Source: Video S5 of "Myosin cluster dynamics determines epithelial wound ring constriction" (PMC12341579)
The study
The authors make round holes, about 50 µm wide, in sheets of MDCK dog kidney epithelial cells by growing them around PDMS micro-pillars and removing the pillars. They study myosin clusters in the actomyosin cable around the hole, classed as radial (constant angular position on the ring) or tangential (moving along it).

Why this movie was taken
It belongs to experiments in which a pulsed laser cuts the cable at a cluster to probe mechanical tension; here the target should be a radial cluster. Live cells express MRLC-KO1 (myosin regulatory light chain) and E-cadherin-mNG (cell-cell junctions). The caption gives myosin as red and E-cadherin as green, but the frames look the other way round (junction-like outlines red, hole border green), so the colour assignment is unsure. Single confocal view; printed clock hh:mm:ss, 00:00:00 to 00:15:00 over 86 frames. Methods state 1.2 s between ablation frames, which does not match an evenly spaced clock. The cut's time and place are not marked in the frames supplied. Scale bar 10 µm.

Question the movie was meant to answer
How do the cable and the hole respond, if at all, when the cable is cut at a cluster?

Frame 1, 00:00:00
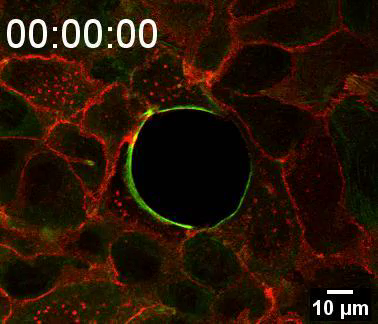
The MDCK cells around this hole share a supracellular actomyosin cable: each bordering cell builds an arc of actin and myosin II along its free edge, and E-cadherin junctions, through catenins, link the arcs into a ring. Myosin motors pull on actin to tension the ring, and because it is curved, that tension pulls the margin inward. In other epithelia, such purse strings close gaps together with lamellipodial crawling. Myosin also gathers into clusters, and the laser cut asks whether the cable at a probably radial cluster carries tension: a loaded cable should recoil and its margin retract, while a slack or well-anchored one should barely move.

At the start the ring is continuous enough to hold a smooth, nearly circular hole about 46 µm wide, close to the pillar's size, with no obvious protrusions into it. I read the rim signal as myosin and the cell outlines as E-cadherin, from their patterns. Myosin is uneven, dense along some bordering cells and faint along others, so contractility probably differs from cell to cell. E-cadherin overlaps the cable where junctions reach the rim, the likely coupling points. Puncta inside some cells may be E-cadherin in endocytic vesicles. No cut or recoil is evident yet.

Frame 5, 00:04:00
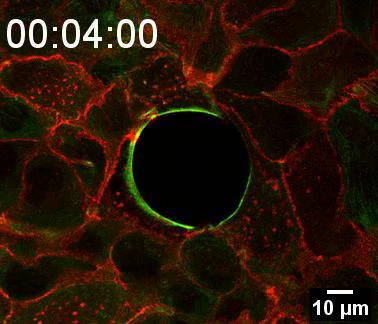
The ring is slowly constricting. The hole's mean diameter falls from about 45.8 to 45.1 µm in these four minutes, roughly 0.17 µm per minute, and the upper-left and upper margins supply most of it, advancing by about 1 µm while the right margin hardly moves. Some of that advance is a shared shift of the tissue behind it, but a shift cannot shrink the hole. No gap opens and no margin springs back, so the cable is intact and probably pulling faster than the surrounding cells resist.

Myosin rearranges as the ring closes. The cluster at the upper-left rim, near a junction, loosens into a compact bead and oblique streaks behind the edge, yet rides inward at a nearly constant angle, as a radial cluster should. The myosin focus below it, beside the next E-cadherin-rich vertex, shifts about 4° along the rim toward it. The free edge between them shortens from about 10 to 9 µm, so the single cell spanning them is probably contracting its own arc.

Myosin also builds up in a strand running from the end of the bright upper arc back to an E-cadherin-rich vertex, perhaps an anchor that passes cable load into the tissue, though a slight focus shift could also reveal it. Uneven myosin along the ring may reflect uneven MRLC-KO1 expression as well as contractility.

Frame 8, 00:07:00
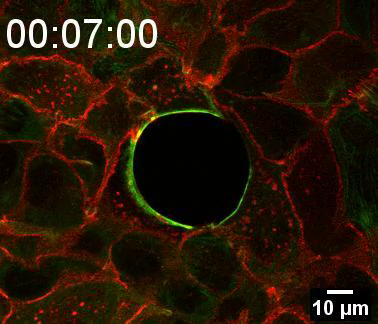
The ring stays intact and keeps closing, its mean diameter falling from about 45.1 to 44.6 µm in three minutes, about the earlier pace. No gap opens in the cable and no margin springs back, so there is no sign of a cut. The upper-left and left margins do most of the moving, which means pull along the cable still exceeds the resistance of the surrounding cells there.

Both upper-left myosin foci now keep their angular positions to within about 2° while the margin carries them inward, as radial clusters should. The bordering cell's free edge between them shortens further, from roughly 9 to 8 µm, consistent with contraction of that cell's own arc.

Myosin in the strand behind the end of the bright upper arc was already distinct at 4 min and brightens only slightly more, so if it is an anchor it is now largely in place. The left arc becomes patchier and its brightest stretch dims, perhaps as myosin redistributes along it. The upper-right margin stays smoothly curved despite almost no myosin signal, which favours weak MRLC-KO1 expression there over a missing cable.

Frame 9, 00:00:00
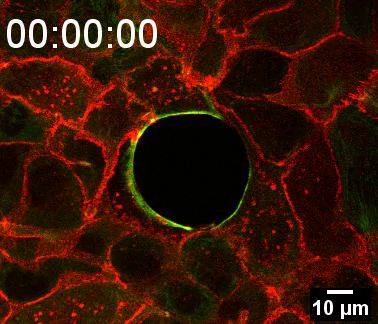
The ring is still intact and unrecoiled, and the clock's return to 00:00:00 probably marks a new acquisition, perhaps the faster one made around the cut. Vesicle-like E-cadherin puncta in the cell above the hole keep much the same arrangement, changed about as much as over one of the preceding one-minute steps, so the pause was probably short. That would make the preceding seven minutes a pre-cut baseline of slow closure.

The upper margin sits about 0.5 µm lower, but nearby puncta and both upper-left foci move with it and the lower margin shifts the same way, so most of this is displacement of the tissue or stage. The hole is also some 0.2–0.4 µm smaller, which would fit continued constriction during the pause. E-cadherin is brighter by almost half in one step across the field while myosin hardly changes, which points to changed imaging of that marker rather than protein turnover, and could bias so small a size difference.

The cable's organisation carries over: myosin still marks the upper arc and the patchy left arc, and the strand toward the E-cadherin-rich vertex persists, consistent with a lasting anchor. Tension remains untested here.

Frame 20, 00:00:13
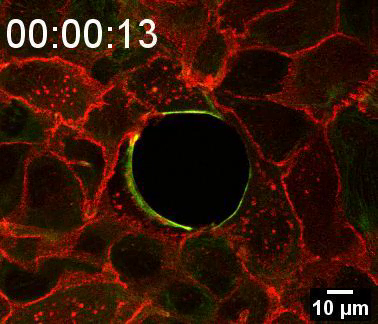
The cable was under tension: it is severed at the upper-left rim, its ends spring apart and the ring opens. It is whole at 1 s and broken at 2 s, where the upper of the two upper-left myosin foci sat, confirming the earlier minutes as a pre-cut baseline and fitting a radial-cluster target. The myosin gap is about 6–7 µm along the rim at 2 s, widens at first by about 1 µm per second and reaches nearly 12 µm by 13 s, already slowing. Bleaching could explain the initial loss, but not the widening.

The slowing suggests stored tension dissipating against cytoplasmic viscosity and junctional or substrate drag. From 2 s the lower end slides about 4 µm along the rim and its remaining focus compacts, probably as released actomyosin contracts; the upper end moves only about 1.3 µm, perhaps because its anchors hold it.

The margin yields as well. The left edge beside the lower stump moves outward by about 0.6 µm and the upper arc by 0.2–0.3 µm, flattening as it goes, while the right and lower margins stay put. The hole's mean diameter rises by about 0.4–0.5 µm, so the cable had been holding this side inward and closure has reversed. E-cadherin outlines farther back stay in place, so surrounding cells contain the release locally. No myosin has refilled the gap yet.

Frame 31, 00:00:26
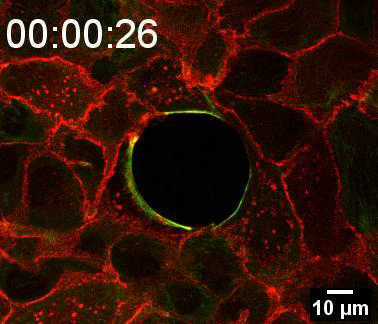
Recoil of the cut cable has slowed sharply but not stopped. The myosin-free gap grows from about 11.5 to 13.3 µm over these 13 s, roughly 0.14 µm per second against about 1 µm per second just after the cut. That fits most stored elastic tension having already been released, leaving slow creep against viscous drag and anchorage. The lower stump with its bright focus slides another 1 µm and the upper stump's tip retreats steadily by about 0.8 µm. A bright E-cadherin-channel spot at that tip moves back with it, so this is real slippage rather than fading of a thin end, and anchors on both sides slow the stumps without fully holding them.

The hole, having opened slightly, now barely changes outline: bordering cells, their junctions and the remaining arcs hold it without a continuous ring. E-cadherin-bearing membrane still spans the gap and a patch in its middle brightens, so the bordering cells probably remain joined there. No clear myosin returns to the gap, so cable repair is not yet visible; cortical repair in other cells often takes tens of seconds to minutes.

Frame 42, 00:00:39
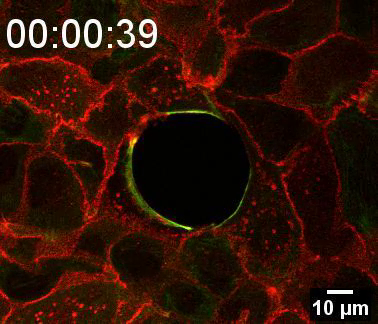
The cut cable is now only creeping. Over these 13 s the lower stump and its bright myosin focus slide by about 0.5 µm and the upper stump's tip retreats by about 0.6 µm, so the myosin-free gap widens from about 13 to 14 µm, at a little over half the rate of the previous interval. Stored tension is probably largely spent, and what remains drags the stumps slowly past their attachments to junctions and substrate.

E-cadherin-bearing membrane still bridges the gap with a ragged, patchy edge and small puncta facing the hole. The patch in the middle of the gap brightens further although E-cadherin is bleaching across the field, so membrane or junctional E-cadherin is probably gathering there; the membrane may be ruffling, shedding fragments or remodelling after laser damage.

The hole neither widens clearly nor resumes constriction, and the strand toward the E-cadherin-rich vertex persists, so the surrounding cells and surviving arcs keep carrying the load. Myosin has not clearly returned to the gap, so repair remains undetected.

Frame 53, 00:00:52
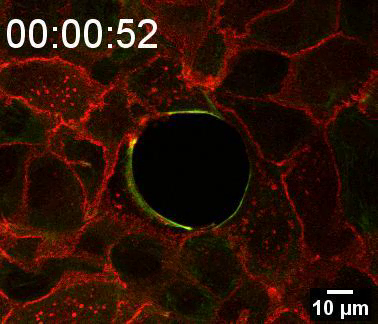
The severed ends keep creeping apart: the lower stump slides by about 0.4 µm and the upper stump's tip by about 0.5 µm over these 13 s, taking the myosin-free gap from about 14 to 15 µm. The rate, near 0.07 µm per second, is almost the same as in the previous interval, so the fast elastic recoil has given way to slow, steady slippage. Residual tension in both stumps probably pulls against junctions and substrate adhesions that yield gradually, though slow relaxation of the damaged cell could add to it.

The hole stays at the slightly enlarged size it reached just after the cut, about half a micrometre wider on average than before, without resuming the closure seen earlier. Adhesion and the surrounding cells probably hold it open at this size, while an intact cable matters for the slower business of closing it.

E-cadherin-bearing membrane still bridges the gap with its ragged edge and puncta, without clear progress toward smoothing. No myosin has detectably returned, so repair, if started, has not yet rebuilt a contractile bundle there.

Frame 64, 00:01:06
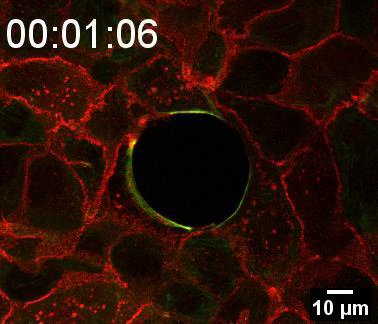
The severed cable goes on creeping for another 14 s. Each stump retreats by about 0.4 µm, so the myosin-free gap widens from about 15 to 16 µm, at close to 0.06 µm per second. With myosin still present in both stumps, this slow, steady retreat is better explained by a residual pull on yielding anchors than by complete loss of contractility, though a second cut would be needed to tell.

The E-cadherin-rich patch in the middle of the gap looks slightly more compact and a thin E-cadherin line still links it toward the upper stump, but these differences are close to frame-to-frame flicker. The bordering cells therefore probably keep their membranes joined across the damage, without clear evidence of healing. No distinct myosin bundle has appeared there.

The hole keeps its slightly enlarged size and neither opens further nor closes, and the neighbouring junctions barely shift, so the response remains local to the cut and closure is stalled more than a minute afterwards.

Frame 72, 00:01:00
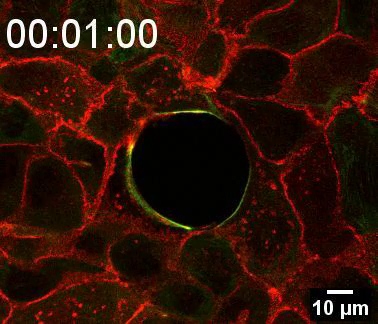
Repair of the severed cable now seems to be starting, although its lower stump is still retreating. The gap creeps to about 17 µm by 1:12 and the clock's second return to 00:00:00, which probably begins a slower follow-up series. One minute later, the ragged margin facing the gap has become a smoother, more continuous E-cadherin-bearing band between the stumps. The bordering cells have probably resealed and flattened their damaged membrane and cortex.

The two stumps behave differently. The upper stump's thin end now extends about 2.5 µm back toward the gap, while the lower stump's myosin focus slides a further 1.6 µm away along the rim and spreads from a compact spot into a streak. New actin and myosin assembly could extend the upper end, and continued slippage with relaxation of the compacted bundle could explain the lower, but both signals are brighter and crisper overall, so changed imaging may reveal part of the upper stump's gain.

Most of the gap still lacks a clear myosin bundle, and the hole stays at its enlarged size, so membrane smoothing precedes any restored constriction.

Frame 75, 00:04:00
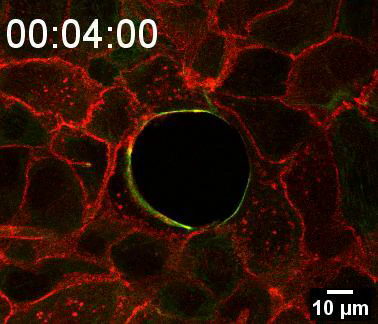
Repair has moved on to the cable itself: bordering cells now appear to be rebuilding a thin contractile bundle across the cut. Myosin was largely missing from the gap at 1–2 min, but a faint line appears along its hole-facing edge by 3 min, and by 4 min it curves from the upper stump most of the way to the lower focus. Meanwhile the lower focus slides about 1.5 µm farther from the cut by 3 min and then stops. The stumps are therefore not being pulled back together, and new actomyosin assembly along the resealed cortex is the likelier source. Spread of myosin from the upper stump, whose end advances by about 2 µm between 1 and 2 min, may also contribute, and slight focus change could exaggerate the gain.

The E-cadherin patches in the gap thin into a smoother band, and nearby junctions remodel: the irregular loop behind the upper stump is lost, and the adjacent cell's pointed apex broadens by 4 min. The hole stays at about the size it reached after the cut, so closure remains stalled while the new bundle is thin and incomplete.

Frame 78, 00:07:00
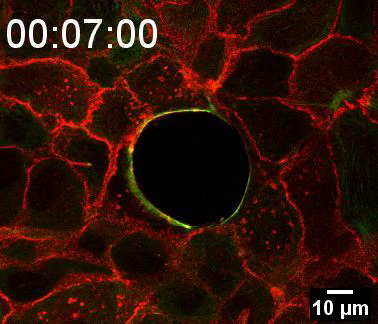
The bordering cells now complete a continuous actomyosin cable across the cut, and the hole begins to close again. Myosin along the gap was faint and uneven at 4 min, strengthens from the upper stump downward at 5–6 min, and by 7 min forms an unbroken line into the lower focus. That focus shifts by only about half a micrometre, which favours assembly along the resealed cortex over the stumps being drawn together. In other cells, RhoA-driven actin assembly and myosin activation do this after damage; neither is labelled here.

The left margin advances by roughly 0.6–0.9 µm, and the hole's mean diameter, flat since the cut, falls by about 0.4 µm, mostly after 5 min. Constriction thus resumes as cable continuity returns, which fits the new bundle taking up load, though timing alone does not show that it supplies the force.

E-cadherin near the repair is remodelling too: the junction between the two cells above the gap, straighter at 4 min, breaks up near the rim into puncta and small loops by 7 min. Endocytosis or folding of the junction is plausible.

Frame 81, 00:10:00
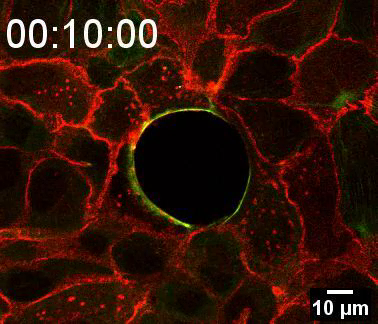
The repaired cable is consolidating and the ring keeps closing. The bordering cells hold an unbroken myosin line across the former cut, and its upper part gathers into a thick, dense focus by 9–10 min. The repaired stretch becomes straighter, and the margin at the lower focus and along the left arc moves inward by about 0.5–0.7 µm while the opposite margin stays put. The hole's mean diameter falls by another 0.4 µm, a pace close to that before the cut. A bundle regaining tension would straighten and advance an edge this way, but only another cut would test tension.

E-cadherin at the repair gathers into two patches, one where the junction between the two cells above the gap meets the rim, next to the new myosin focus, and one beside the lower focus, perhaps anchoring the new bundle at both ends. From about 9 min the upper patch starts to slide along the rim toward the lower one. That junction, fragmented at 7 min, becomes more continuous again, with fewer, clearer puncta beside it. Its breakup therefore looks like transient remodelling rather than lasting loss of adhesion.

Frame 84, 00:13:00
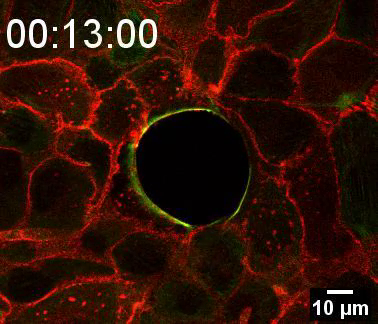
The rebuilt arc is contracting. The cell whose edge was cut shortens its free margin between its two E-cadherin-rich junctions from about 10 µm at 10 min to about 7 µm at 13 min, as the upper junction and its bright myosin focus slide along the rim toward the lower focus, which moves about 1 µm the other way. Before the cut the same edge shortened to roughly this length, so the cell is probably repeating that contraction with its new bundle; one cell being squeezed out of the margin by its neighbours would look similar.

The margin at the lower focus and along the left arc below it advances by about 0.6 µm over these three minutes, while the opposite margin and the E-cadherin junction behind the left bordering cell stay nearly fixed, so tissue drift is an unlikely explanation. The hole's mean diameter falls by about 0.3 µm, so closure is still slow and comes mainly from the repaired side.

The left arc's myosin widens as its inner edge advances and its outer edge stays put. Just above the cut, myosin also spreads behind the rim. Bundles may be splaying apart or new ones assembling, though a change in cell height through the confocal plane could look similar. The left cell may also be spreading or crawling forward; no obvious lamellipodium is visible.

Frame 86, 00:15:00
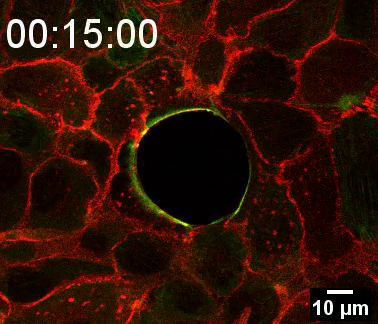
The ring ends the movie repaired and still closing from the side that was cut. The margin at the lower focus and along the left arc advances by perhaps another 0.3 µm in two minutes, while the opposite margin and the E-cadherin junction behind the left bordering cell stay nearly fixed. The cut cell's free edge shortens slightly further, to under 7 µm, less than its length just before the cut, and the junction above it pulls a small kink into the rim. That kink suggests the arcs on either side are pulling on this junction, without any sudden contraction.

Myosin remains continuous across the former cut, and the left arc stays broad and diffuse, perhaps as looser bundles or a sloping cell edge. The E-cadherin junction above the repair looks more continuous down to the rim, supporting its earlier breakup as transient.

Together, the frames show a ring that was slowly constricting, opened slightly when its cable was cut, stalled for about five minutes while the cable was rebuilt, and then closed again at about 0.13 µm per minute, close to its earlier pace. Adhesion and neighbouring cells probably limited the opening; whether the new cable regained its original tension remains untested.

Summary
MDCK cells bordering the hole each build an actomyosin arc along the free edge, and E-cadherin junctions link these arcs into a tensed ring. The clock restarts twice, so I read three series.
- Before the cut (0–7 min): The ring constricted slowly, its mean diameter falling from about 45.8 to 44.6 µm (roughly 0.17 µm per minute). The upper-left myosin focus rode inward at a constant angle.
- Fast series (0–1:12): The cable broke at that focus between 1 and 2 s. The myosin-free gap was 6–7 µm at 2 s, nearly 12 µm at 13 s and 13 µm at 26 s, then crept to about 17 µm without a true plateau. The margin beside the cut moved outward by up to 0.6 µm and the mean diameter rose by about half a micrometre. Stored tension was probably released against viscous drag, with anchors yielding slowly.
- Follow-up (0–15 min): E-cadherin-bearing membrane in the gap had smoothed by 1 min, while the lower stump retreated until about 3 min. A thin myosin line appeared at 3–4 min and was continuous by 7 min. The hole kept its enlarged size until about 5 min, then closed at about 0.13 µm per minute to a mean diameter near 43.5 µm.

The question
The movie largely answers it. The cable was under tension where it was cut: its ends separated at about 1 µm per second and then slowed. The hole responds modestly but clearly: it opens slightly within seconds, constriction stalls for about five minutes, and closure resumes as myosin continuity returns, mainly by a 2 µm advance of the cut side. Timing suggests that closure depends on an intact cable, but crawling or the surrounding cells could also drive the recovery. The focus kept its angular position as the ring closed, which fits a radial cluster, but one cut cannot show whether radial clusters carry special tension. The cut is inferred from the break, and bleaching may enlarge the initial gap.

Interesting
1. The cable is rebuilt in place. Myosin fills the gap along the free edge while the lower stump first slides away and then holds still, suggesting local assembly rather than rejoining of the stumps. Fairly sure. Test with RhoA and actin reporters, a ROCK inhibitor, photoconverted stump myosin and a second cut.

2. The repaired cell contracts its own edge. Its free margin between two E-cadherin junctions shortened from about 10 to 7–8 µm before the cut, and again from about 10 to under 7 µm between 10 and 15 min on the new bundle. Sure of the shortening, less sure that this cell's myosin drives it rather than its neighbours. Test by cutting the new bundle, or by inhibiting myosin in that cell alone.

3. The junction above the cut remodels reversibly. E-cadherin there breaks into puncta and loops around 7 min, then becomes more continuous by 15 min. Loss of cable load could trigger endocytosis or folding. Fairly sure of the change, unsure of the cause. Test with endocytosis inhibitors, z-stacks, and mock cuts that control for laser damage.

